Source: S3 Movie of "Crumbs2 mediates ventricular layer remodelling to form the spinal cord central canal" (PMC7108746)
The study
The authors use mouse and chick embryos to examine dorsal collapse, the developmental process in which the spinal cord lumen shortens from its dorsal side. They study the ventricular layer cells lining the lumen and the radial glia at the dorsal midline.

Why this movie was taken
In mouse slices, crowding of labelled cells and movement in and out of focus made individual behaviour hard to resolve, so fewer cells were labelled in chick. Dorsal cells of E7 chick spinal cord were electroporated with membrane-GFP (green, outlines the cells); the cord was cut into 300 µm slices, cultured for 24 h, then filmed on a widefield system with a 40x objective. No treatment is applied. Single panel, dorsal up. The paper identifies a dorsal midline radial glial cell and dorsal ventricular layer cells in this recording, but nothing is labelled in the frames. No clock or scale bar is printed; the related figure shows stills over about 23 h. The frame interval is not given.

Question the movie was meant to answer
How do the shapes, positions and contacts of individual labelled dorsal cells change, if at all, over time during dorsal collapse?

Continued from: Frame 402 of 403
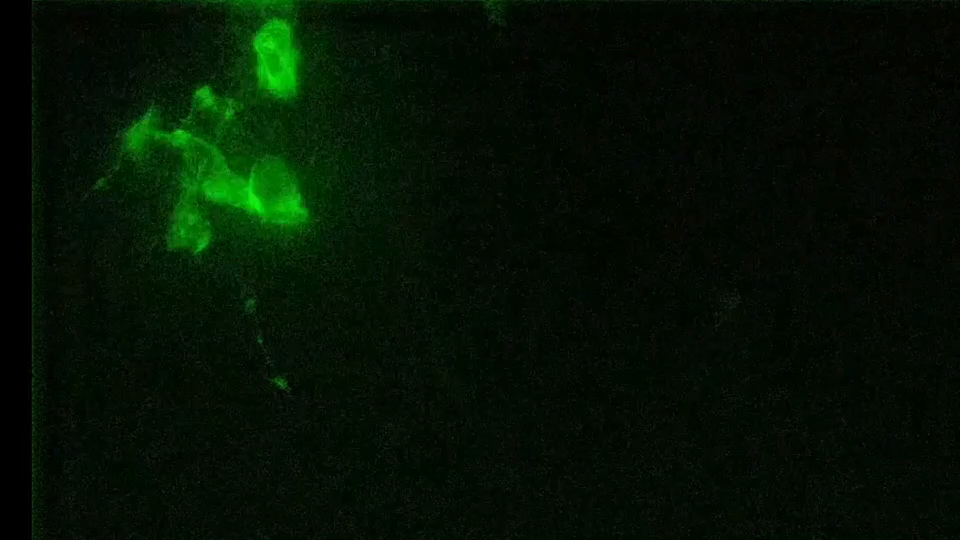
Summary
Dorsal ventricular layer cells span the epithelium and anchor apical endfeet at the lumen. In frames 1–203, the labelled cells reshaped their somata, extended and withdrew side protrusions, and shifted cytoplasm along their processes, while most ventral tips held position. Between frames 203 and 255, one slender process withdrew from the endfoot row and its probable soma moved dorsally; over the same interval the outlying faint cell's ventral process thinned to a beaded strand that lost any resolved link to its soma. By frame 301 the brightest cell's endfoot was retreating too, and a new growth-cone-like process swung dorsally. By frame 351 its entire ventral process had shortened and its soma had moved dorsally by more than its own width; through frame 402 it mainly explored with that leading process. Junction loss followed by actomyosin contraction probably explains the withdrawals, but neither was labelled. Frame 304 alone is a misplaced copy of the final state (compare 304 with 402) and not evidence of a sudden change; frames 302–303 simply repeat 301. Each image is held for two or three frames, giving 148 distinct time points; if these span the roughly 23 h of the related figure, they are about 9 min apart.

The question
Largely answered for shape and position. The brightest cell goes from an elongated, ventrally anchored cell (frames 1, 56, 203) to a compact, dorsally displaced cell with a dorsal leading process (351, 402). This fits individual cells leaving the lumen lining during collapse. The slender cell's earlier release (203–255) is probable: the single-plane recording of the same slice (S5 Movie) also shows its process shortening beside a stationary bright endfoot, though its soma pairing is inferred. The outlying cell probably loses its thick connection toward the lumen without moving far. Contacts are not resolved: processes reach and cross the outlying cell, and a thin strand links the rear and bright cells until about frame 321, but adhesion and overlap look alike. I cannot identify the midline glial cell, and the lumen is unlabelled, so its shortening is not shown.

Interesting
1. The bright cell's new process appears beside its soma (258–266) before endfoot retreat is clear (271–301), then swings from ventral to dorsal. Repolarisation may begin before full release. I am moderately sure of the order, although the two are only a few time points apart. Imaging ZO-1 or N-cadherin with a centrosome marker in three dimensions would test it.

2. A beaded ventral strand persists (241–402) on the course of the outlying cell's former process, off the bright cell's retraction path. It could be a severed, degenerating process or a very thin tether still joining that cell to the lumen, and would be much longer than the apical tip shed by newborn chick neurons (PMC5653239). My confidence in the cell of origin is moderate and in the mechanism low. Photoconverting that soma and looking for spread into the strand would separate the two.

3. The detached cell advances unevenly: its soma moves dorsally behind a swelling (305–351), then slows greatly while its leading process extends and retracts (351–402). This could be neuron-like saltatory migration, in which process extension alternates with soma translocation (PMC7490296). Confidence is moderate for the motion and low for the mechanism, because only one advance is seen. Nuclear and centrosome reporters, with acute myosin II inhibition after release, would test it.

